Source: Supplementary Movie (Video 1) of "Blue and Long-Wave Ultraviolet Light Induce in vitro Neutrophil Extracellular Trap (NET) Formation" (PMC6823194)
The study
The authors isolate neutrophils from fresh venous blood of healthy human donors, expose them to light of defined wavelengths and doses in culture, and test how the cells respond, focusing on their chromatin.

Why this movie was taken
It is the first live-cell test of broad-spectrum UVA light. Neutrophils in a channel slide, in RPMI medium with HEPES at 37 °C, were irradiated for 3 min with 300-400 nm light (about 60 J/cm2) through the microscope's DAPI filter set. DNA is stained with Hoechst, shown in grey, so only the nuclear DNA is visible, not the cell outline. Widefield fluorescence, single panel, one frame per min with 15 ms exposure; the printed clock runs from 00:00:00 to 03:30:00 h. Scale bar 20 µm. The file has no descriptive caption; that this field lies in the irradiated area, and whether the 3 min exposure ends before the first frame, are inferred or not stated. The thin green line at the right edge is not explained.

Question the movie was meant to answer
Do the shape, size and staining of neutrophil nuclei change over 3.5 h with UVA exposure, and if so how and when?

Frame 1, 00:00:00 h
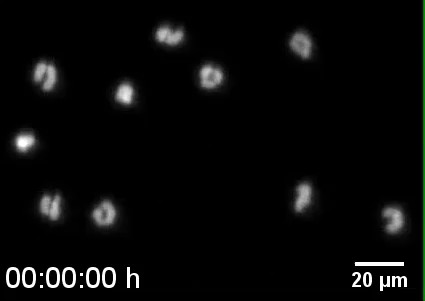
These human neutrophils are short-lived, non-dividing blood cells that carry most of their DNA as dense heterochromatin, folded into lobes joined by thin bridges. A flexible envelope, low in A-type lamins and shaped by the lamin B receptor, holds this form and lets the nucleus squeeze through tissue. Hoechst reports only the DNA here, so granules, cytoplasm and plasma membrane are present but unseen.

UVA is absorbed by cellular chromophores and can generate reactive oxygen species, damaging DNA, membranes and mitochondria. The experiment asks how the chromatin responds. In other work, stressed neutrophils may undergo apoptosis, with the nucleus shrinking and condensing, or NETosis, in which histone modification and proteases loosen chromatin until lobes merge, the nucleus swells and DNA may be released.

At the start, most of the ten nuclei still have resting architecture: paired lobes, horseshoes and rings, roughly 10 µm across, with sharp clefts or central gaps and no DNA spread outside them. Chromatin is therefore still packed and confined, even if the light dose has already been given. Two nuclei are smaller, brighter and unlobed; they may be stacked lobes seen end-on, already condensing cells, or a contaminating lymphocyte, and a single frame cannot decide.

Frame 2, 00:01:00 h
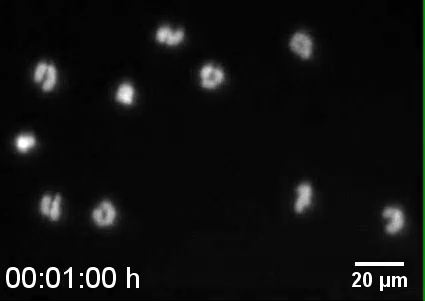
The neutrophils hold their chromatin in its resting form over this minute. All ten nuclei keep the same lobes, clefts and central gaps, with no measurable swelling or shrinkage. Any photochemical damage from the UVA would occur within moments of absorption, but remodelling chromatin through enzymes such as proteases or histone-modifying deiminases probably takes much longer, so an unchanged nucleus does not mean an unharmed cell. The faint, even rise in background is more likely an imaging change than released DNA, because no nucleus loses its edge.

The cells are also not migrating: each nucleus stays within about a micron of its position, whereas crawling neutrophils in other work cover roughly 10 µm per minute. They are probably settled on the slide but unpolarised, although light-induced paralysis cannot be excluded without an unirradiated field. The two compact, bright nuclei are equally stable, so their identity remains open.

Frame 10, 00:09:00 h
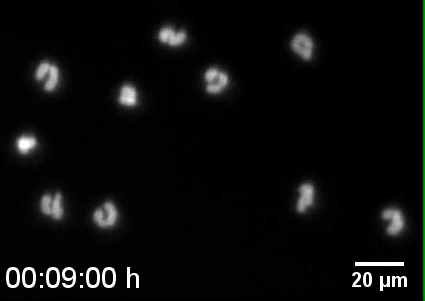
The neutrophils still hold their chromatin in condensed lobes, but a few nuclei are now rearranging those lobes. The central ring-shaped nucleus opens gradually into a C from about 5 min on, as a gap forms between neighbouring lobes. It also moves 1-2 µm beyond the small shift shared by all the cells. A second ring, among the lower cells, opens more slightly. The lobes keep their thickness and sharp edges, so this is bending or turning of a flexible nucleus, not decondensation. Cytoskeletal forces probably drive it, which would mean that at least this cell is not fully paralysed; a passive tilt could look similar.

One of the two compact nuclei becomes a little dimmer and shows separate dense patches. That favours stacked neutrophil lobes over progressive apoptotic condensation. The other stays uniformly bright and unresolved. With no swelling, lobe fusion or DNA release by 9 min, any chromatin response to UVA is still below what Hoechst can show.

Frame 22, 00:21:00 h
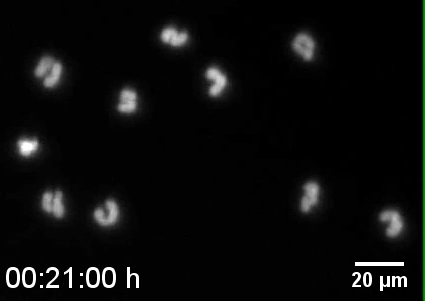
The neutrophils are still shifting intact lobes inside largely stationary cells, and their chromatin stays packed. The central nucleus keeps unfolding: its C loses the inward curl over several minutes and becomes an open chevron, with lobes as thick and crisp as before. The dimmer compact nucleus separates into stacked bars with a clear cleft by 21 min, which strengthens its reading as a neutrophil whose lobes were piled up. Several nuclei also move 1-2 µm in different directions, too unlike one another to be stage drift, although part of the stacked nucleus's movement is its own unfolding. Slow cytoskeletal pulling or cell settling probably causes this, far short of crawling.

The upper-left nucleus may be the first to differ. From about 15 min its paired lobes broaden slightly, and one becomes dimmer. That could be early chromatin loosening, which spreads the same DNA over a larger area, but tilt or defocus would look alike. Its cleft persists, so lobe fusion has not occurred. The brightest nucleus stays compact and unresolved, and no DNA escapes.

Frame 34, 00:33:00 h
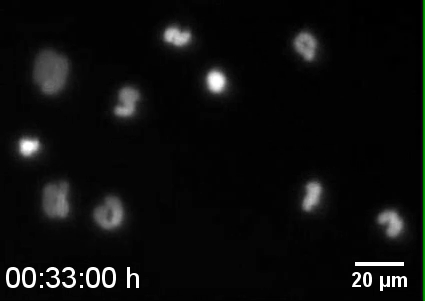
The neutrophils now split into two opposite chromatin responses. In the upper-left cell, the loosening suspected earlier is real: one lobe dims and spreads first, its partner follows, and by 33 min the cleft is gone and a smooth, dim nucleus measures about 14 × 18 µm, up from about 11 × 13 µm. The same DNA now fills more space, still within a defined edge, so it is confined rather than released. The two lower-left nuclei follow several minutes behind, and the neighbouring stacked nucleus unfolds and begins to dim in its upper lobe. This resembles early NETosis, where oxidants, proteases or histone citrullination probably weaken packing, though necrotic swelling remains possible.

The central nucleus instead collapses between about 23 and 33 min from a chevron into a very bright sphere about 8 µm across, as in apoptotic pyknosis. Its earlier unfolding may therefore have been a prelude to collapse rather than motility. The other five nuclei remain largely unchanged, so the response is asynchronous between cells.

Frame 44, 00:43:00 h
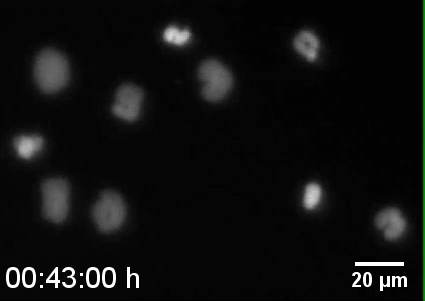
The neutrophils are converging on chromatin decondensation, and the central cell overturns my reading of pyknosis. Its bright sphere springs open into a dimmer bean between 34 and 35 min, doubling its projected area in one minute, then swells to about 15 × 18 µm by 43 min. Total Hoechst signal hardly changes, so the same DNA is being repacked. Apoptotic condensation would not normally reverse like this, so the compact stage was probably transient contraction or folding of the nucleus, perhaps as the cell rounded up. The sudden opening suggests release from a mechanical constraint, followed by slower swelling as weakened chromatin expands.

The stacked nucleus and lower-left pair lose most of their clefts and the central gap. The first cell to swell is largest at about 37-39 min, then begins to shrink slightly and brighten, as if its envelope or cell boundary now limits it and it is rounding up. The unresolved compact nucleus spreads into dimmer lobes, favouring a neutrophil, and the horseshoe-shaped lower-right nucleus begins to broaden. The rod-shaped nucleus instead shortens and brightens, possibly the same compact prelude. Two upper nuclei remain largely lobed, although the ring-shaped one is swelling slowly. No DNA escapes; this fits early NETosis, but necrotic swelling is not excluded.

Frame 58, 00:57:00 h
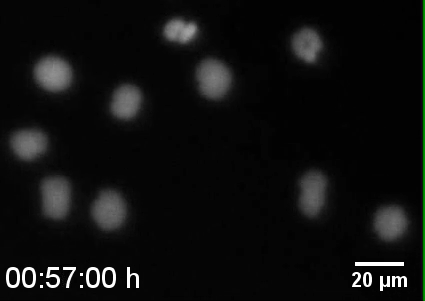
The neutrophils have almost all decondensed their chromatin by 57 min: eight of ten nuclei are broad and dim with little or no lobe structure, and the last two have started. The rod-shaped nucleus stays compact until 46 min, then dims and expands within minutes from roughly 8 × 11 to 12 × 19 µm, keeping a waist between former lobes. As in the central cell, compaction preceded an abrupt opening, so it may be a brief stage some nuclei pass through. The lower-right horseshoe closes its cleft by about 48 min, and the formerly compact left nucleus becomes a smooth oval.

The first cell to swell continues to round. Its nucleus shrinks from about 15 × 18 to 15-16 µm and brightens, probably because swollen, softened chromatin is relaxing into a thicker sphere as the cell rounds up; renewed condensation is less likely. Its total Hoechst signal also rises by about 15%, so a little extra dye or more accessible DNA contributes.

The two upper nuclei broaden and dim but retain a cleft or faint central gap. DNA remains confined, consistent with NETosis before rupture, though necrotic swelling is still possible.

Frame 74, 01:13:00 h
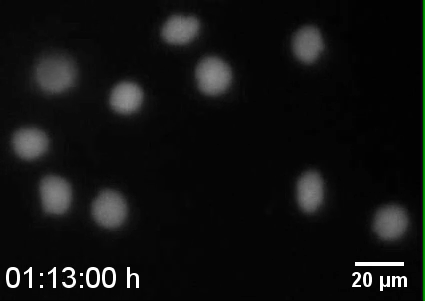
The first neutrophil to swell has now probably ruptured, the step from confined to released chromatin. Its nucleus stays round and bright until 01:09. By 01:10 it has dimmed to roughly half, widened from about 16 to 18-19 µm and lost its sharp edge, and a faint haze reaches some 25 µm from its centre. That is well beyond a neutrophil's radius, so Hoechst-bright material probably leaves the cell. An abrupt change after some 30-40 min of confined swelling suggests that a barrier gave way, the plasma membrane and whatever remained of the nuclear envelope. Defocus is unlikely, since its neighbours stay crisp. With no membrane marker, this fits NETosis but also lytic necrosis.

The two upper nuclei now lose their lobes too: one loses its central gap by about 01:05, and the other's cleft shrinks to a notch by 01:08. All ten cells have therefore responded, on their own schedules. The rod-shaped nucleus loses its waist, while the nucleus beside the ruptured cell rounds and brightens, repeating that cell's earlier phase. In PMA-driven NETosis, cells likewise round up before the plasma membrane ruptures (PMC6138659), so rounding may be a stage before rupture.

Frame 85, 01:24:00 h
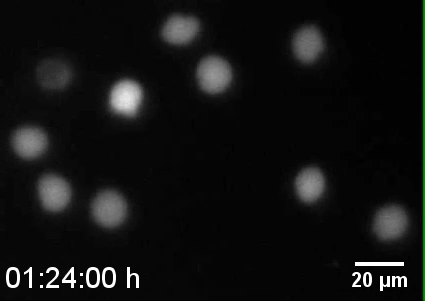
The first ruptured neutrophil is losing its remaining chromatin signal, while the cell beside it changes in a different way. The ruptured cell fades steadily into a ghost, its visible DNA shrinking from about 18 to 14-15 µm. Released strands probably spread too thin to detect, although DNA degradation or dye loss could contribute; no threads are visible.

Its neighbour pushes out a blunt bulge on one side by 01:17, perhaps where its envelope or cortex has weakened, then brightens strongly through 01:24. Its total Hoechst signal rises by about three quarters in seven minutes without a haze around it, which neither condensation nor rounding explains. A leaky plasma membrane, failed dye export or more accessible DNA could admit more Hoechst. This differs from the slow gain in every unruptured nucleus, about 15-35% between 10 and 68 min, which may be gradual dye uptake or easier access to loosened DNA; an imaging drift cannot be excluded. The first cell's slow brightening before rupture was partly this shared gain.

The rod-shaped nucleus shortens from about 12 × 18 to 13 × 16 µm as it rounds. The others stay swollen and confined, so rupture remains asynchronous.

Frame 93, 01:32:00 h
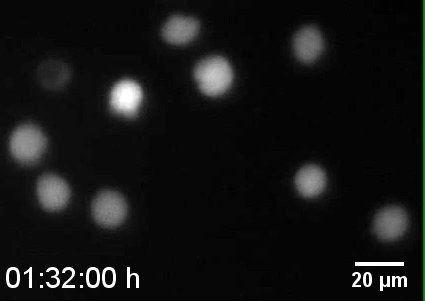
Two more neutrophils now go through an abrupt second expansion, probably because a barrier around their swollen chromatin gives way. Between 01:26 and 01:27 the central nucleus widens from about 15 × 16 to 16-17 × 17-18 µm, gains a shallow bulge on one side and dims slightly, as expected when the same DNA spreads. It then brightens through 01:32, and its total Hoechst signal rises by about 45%. This repeats the bulge-then-brightening order of the cell beside the ghost, which favours membrane leakage or newly accessible DNA over condensation.

The left nucleus follows at 01:30. Within one minute its area grows by half, it dims, and a faint haze spreads some 25 µm from it; by 01:32 it has rebrightened and its total signal is up by about 30%. Soluble dye or cell contents may escape as the plasma membrane opens, while fresh Hoechst enters and binds the retained DNA. Osmotic swelling through a leaky membrane is an alternative to nuclear-envelope failure.

The bright cell nearly plateaus from about 01:28, partly because its core saturates the display. It keeps its bulge and has not visibly released DNA. The ghost fades further, the rod-shaped nucleus becomes nearly round, and the others stay confined.

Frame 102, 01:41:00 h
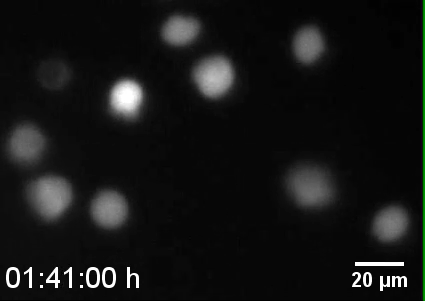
Two more neutrophils abruptly lose confinement of their swollen chromatin. The formerly rod-shaped nucleus is round and about 13 µm wide at 01:34. By 01:35 it is about 17 µm across, much dimmer at its centre and surrounded by a faint haze, then it spreads more slowly to about 19-20 µm with a blurred edge. A minute-scale jump followed by slow spreading suggests failure of a barrier, then chromatin diffusing through the cell or a leaking membrane. Its total Hoechst signal first rises by about 30%, peaking at 01:37, and is back near its starting value by 01:41.

The outer cell of the lower-left pair expands between 01:35 and 01:36, from about 14 × 16 to 19 µm, then rebrightens off-centre, leaving a dim shoulder on its outer side; its total signal also ends about 30% higher. It was still oval, so full rounding is not required. Chromatin may bulge through a local gap while the rest stays tethered; only a membrane marker could place that gap.

The left nucleus, which expanded at 01:30, now fades steadily at nearly constant size, as the ghost did. The central nucleus has only just begun to decline. Expansion, a rise in Hoechst and then a fall is therefore a shared order with different speeds: first probably dye entry, then loss through dispersal, degradation or unbinding. Lytic necrosis remains possible alongside NETosis.

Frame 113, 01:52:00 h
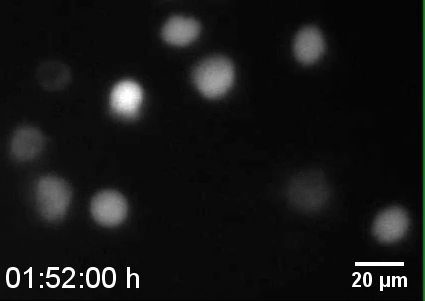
The neutrophils that lost confinement are now losing detectable DNA at different rates, and no further cell visibly ruptures. The formerly rod-shaped cell fades fastest: its diffuse chromatin drops to about half its brightness or less, and its visible width falls from about 19-20 to 17-18 µm. The left nucleus expanded earlier yet fades more slowly, so time since expansion alone does not set the rate. A wider breach or looser chromatin might speed loss.

The outer lower-left cell gradually loses its dim shoulder and narrows from about 18 to 15 µm while dimming. Its retained chromatin is therefore not stably tethered. Escaping DNA may become too dilute to see, or nucleases or dye loss may remove signal; uniform bleaching cannot explain this, because its partner and the other unruptured nuclei brighten slightly alongside it.

The central nucleus has joined the slow decline, losing about a tenth of its total Hoechst signal while widening slightly. The bright cell has passed its plateau and is about 5% down. Both therefore follow the same course as the faster cells, only more gradually. The first ghost keeps a small, slowly fading residue.

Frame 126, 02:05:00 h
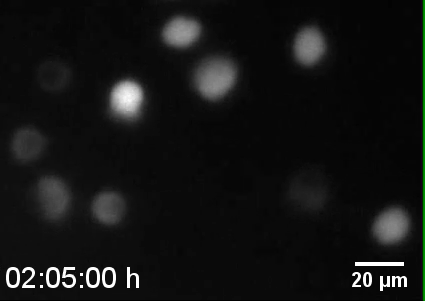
The rounded inner cell of the lower-left pair abruptly loses about half its Hoechst signal, probably as its plasma membrane ruptures and part of its loosened chromatin escapes. It holds until 01:54. At 01:55 it is much dimmer with a blurred edge, and a haze surrounds it, reaching about 25 µm from its centre, far beyond a neutrophil's radius. The haze thins and spreads over the next minutes and is nearly level by about 02:00, so the expelled material is mobile, not an anchored web; freed dye or other soluble fluorescent contents could contribute to it. The cell regains a little signal by 01:57, then fades slowly, so the remaining DNA is probably entangled or still enclosed. Its roundness beforehand supports rounding as a common, though not required, prelude; its slow brightening does not, because the nuclei that have not ruptured share it.

The formerly rod-shaped cell fades to a second ghost, and the left and outer lower-left cells keep losing signal. The first ghost dims to a faint rim. The central nucleus loses a further 15% of its signal and the bright cell about 7%. The three other confined nuclei instead brighten slightly.

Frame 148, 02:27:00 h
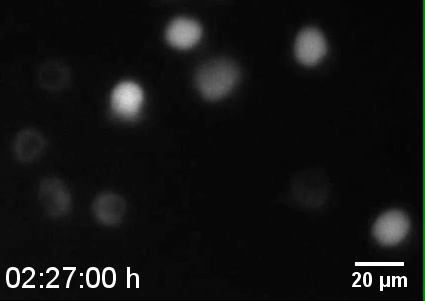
The neutrophils that lost confinement keep losing DNA signal gradually, and no further cell visibly ruptures. The left nucleus loses signal mainly from its interior and becomes a faint ring about 13 µm across by 02:27, resembling the first ghost. Loosened central chromatin probably escapes or is degraded first, while a residue stays at the edge, perhaps tethered to envelope remnants or trapped under the cell boundary. Hoechst or autofluorescence in membranes could also leave a rim. The outer lower-left cell thins unevenly, keeping more signal on the side facing its partner, which also fades slowly.

The central nucleus loses more than a quarter of its signal at nearly constant or slightly greater width, and the bright cell about a tenth, leaving it near four fifths of its peak. Both are therefore losing signal too, without a visible burst.

The uppermost nucleus becomes distinctly rounder, possibly the prelude seen in other cells. It and the two remaining swollen nuclei, at the upper right and lower right, each gain 8-10% in total Hoechst signal. Their shared gain shows that the fading elsewhere is neither uniform bleaching nor a weaker lamp.

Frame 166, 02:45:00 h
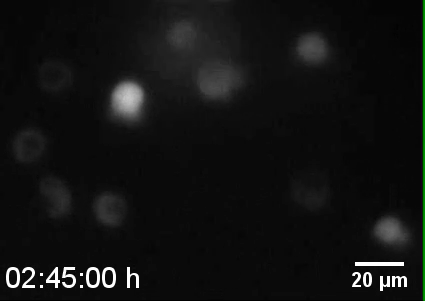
The last three neutrophils whose Hoechst signal was still rising now probably rupture within ten minutes, each spilling loosened chromatin. All three had become nearly round first. The lower-right cell goes first: from 02:36 to 02:40 its nucleus loses half its signal, shrinks from about 15 to 12 µm and leaves a dim shoulder and haze on its outer side, suggesting a local breach. The upper-right nucleus loses half its signal within one minute, at 02:41, and a wide haze spreads from it.

The uppermost cell collapses between 02:44 and 02:45 to a remnant with less than a quarter of its signal. The hazes of these last two cells extend some 25-30 µm from the nucleus, far beyond a neutrophil's edge, as in the earlier burst of the inner lower-left cell. Hoechst-bright material clearly leaves these cells, so their plasma membranes have probably opened, although freed dye could contribute. Such diffuse clouds fit terminal NETosis or lytic necrosis.

The central nucleus keeps fading and becomes irregular, and the older ghosts change little. The bright cell never bursts visibly, yet it is down to about two thirds of its peak signal.

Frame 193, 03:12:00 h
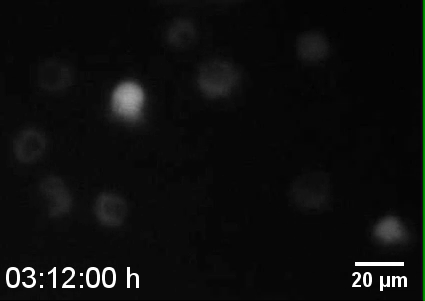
The neutrophils are now in a slow terminal phase: the open cells keep losing DNA signal, and no new rupture is visible. The haze around the uppermost cell thins outward and is almost level with its surroundings by about 02:50, so that cloud, like the earlier ones, was mobile and not an anchored NET. Long chromatin strands should diffuse away much more slowly, so the cloud probably held short DNA fragments, freed dye or other soluble contents, or was carried off by fluid flow. It still indicates an open cell, but not a persisting extracellular web.

That cell settles into a faint, incomplete ring, and the inner lower-left cell becomes slightly more ring-like too, echoing the left cell's loss from the interior with residue at the edge. The upper-right nucleus, ruptured at 02:41, fades to less than half, and the central one thins similarly. The lower-right cell retains a compact bright core despite its probable breach, perhaps tangled or enclosed chromatin. The bright cell, still swollen with its bulge, loses a further 15% and falls to about 60% of its peak. The oldest ghosts barely change.

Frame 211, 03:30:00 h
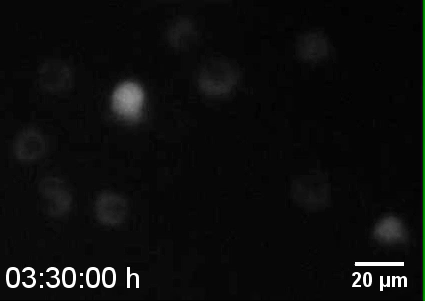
The neutrophils end the movie in slow terminal loss of DNA signal, and no further cell visibly ruptures. The central nucleus changes most: it keeps its width of about 17 µm but fades, and its interior empties until a crescent remains along its lower edge. This resembles the loss from the interior seen in other open cells. The upper-right nucleus fades too, while the lower-right cell's compact core dims only modestly, so trapped chromatin leaves slowly. The older ghosts change little.

The bright cell is still swollen and by far the brightest, but it has lost about half of its peak Hoechst signal in a slow decline since about 01:45. It is now back near its level before the sharp rise at 01:17, so its decline may be escape of the extra dye rather than loss of DNA.

Across the movie, all ten nuclei lost their lobes and swelled, and all ten later lost signal, nine of them down to a third of their peak or less, each on its own schedule. That order fits NETosis, but the clouds dispersed and no lasting extracellular web appeared, and without membrane or NET markers lytic necrosis remains possible. Without an unirradiated field, this movie alone cannot assign the response to UVA.

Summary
Resting neutrophils pack their DNA as heterochromatin in lobes held by a flexible envelope. Hoechst shows most of the ten nuclei still lobed at 00:00, and for about 15 min cells only shift intact lobes. Chromatin then loosens cell by cell: the upper-left nucleus becomes smooth and swollen by 00:33, eight of ten are broad and dim by 00:57, and all have lost their lobes by about 01:08. Total Hoechst signal hardly changes during this swelling, so the same DNA fills more space. Oxidants, proteases or histone citrullination may weaken packing, though none is visible here; in PMA-driven NETosis the swelling itself is largely passive (PMC6138659).

Swollen chromatin stays confined for tens of minutes or longer, and several nuclei round up. Confinement then fails within a minute or a few, first at 01:10, in five cells from 01:27 to 01:55, and in three more between 02:36 and 02:45. Several bursts throw out a haze reaching 25 µm or more, which disperses within minutes, so the plasma membrane has probably opened. Open cells then lose signal over minutes to more than an hour. By 03:30 most are ghosts, one retains a compact core, and one bright swollen cell is at half its peak.

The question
Yes: the nuclei change in shape, size and staining. They go from lobed and about 10 µm across (00:00) to smooth and typically 14-18 µm (00:33 to 01:24). Staining per area falls as they swell, total signal creeps up until a cell opens, some cells then brighten sharply, and finally all ten lose signal, nine of them to a third of their peak or less. Timing varies between cells: swelling begins between about 15 and 47 min, and loss of confinement spans 01:10 to 02:45.

The movie answers the descriptive question clearly but the causal one only partly. No unirradiated field is shown, Hoechst is itself excited by UVA and may add phototoxicity, and each frame adds excitation light. The order fits NETosis, but lytic necrosis remains possible, and no lasting extracellular web appears.

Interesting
First, the central nucleus contracts to an 8 µm bright sphere by 00:33, then springs open within one minute and swells; the rod-shaped one compacts less and opens as suddenly at 00:47. Contraction may come from the cytoskeleton as cells round up. The reversal is certain, the cause a guess. Image actin and lamin B receptor, with actin or myosin inhibitors.

Second, total Hoechst signal doubles in the bright cell (01:17 to 01:40) and rises 30-45% in four others just after their second expansion. All five then fade, the bright cell back to its starting level. This may mean a leaky membrane, failed dye export or more accessible DNA. I am fairly sure of the rise, since unruptured neighbours show only a slow gain, and unsure of its source. Add an impermeant DNA dye and a membrane marker, and block dye export.

Third, several open cells empty from the interior, leaving a rim, and the hazes clear within minutes. Chromatin may be fragmented, with a residue held at the envelope; the haze could also be freed dye or soluble contents. I am fairly sure of the rims and unsure of fragmentation. Test with nuclease inhibitors, DNA sizing, and elastase and citrullinated-histone staining.

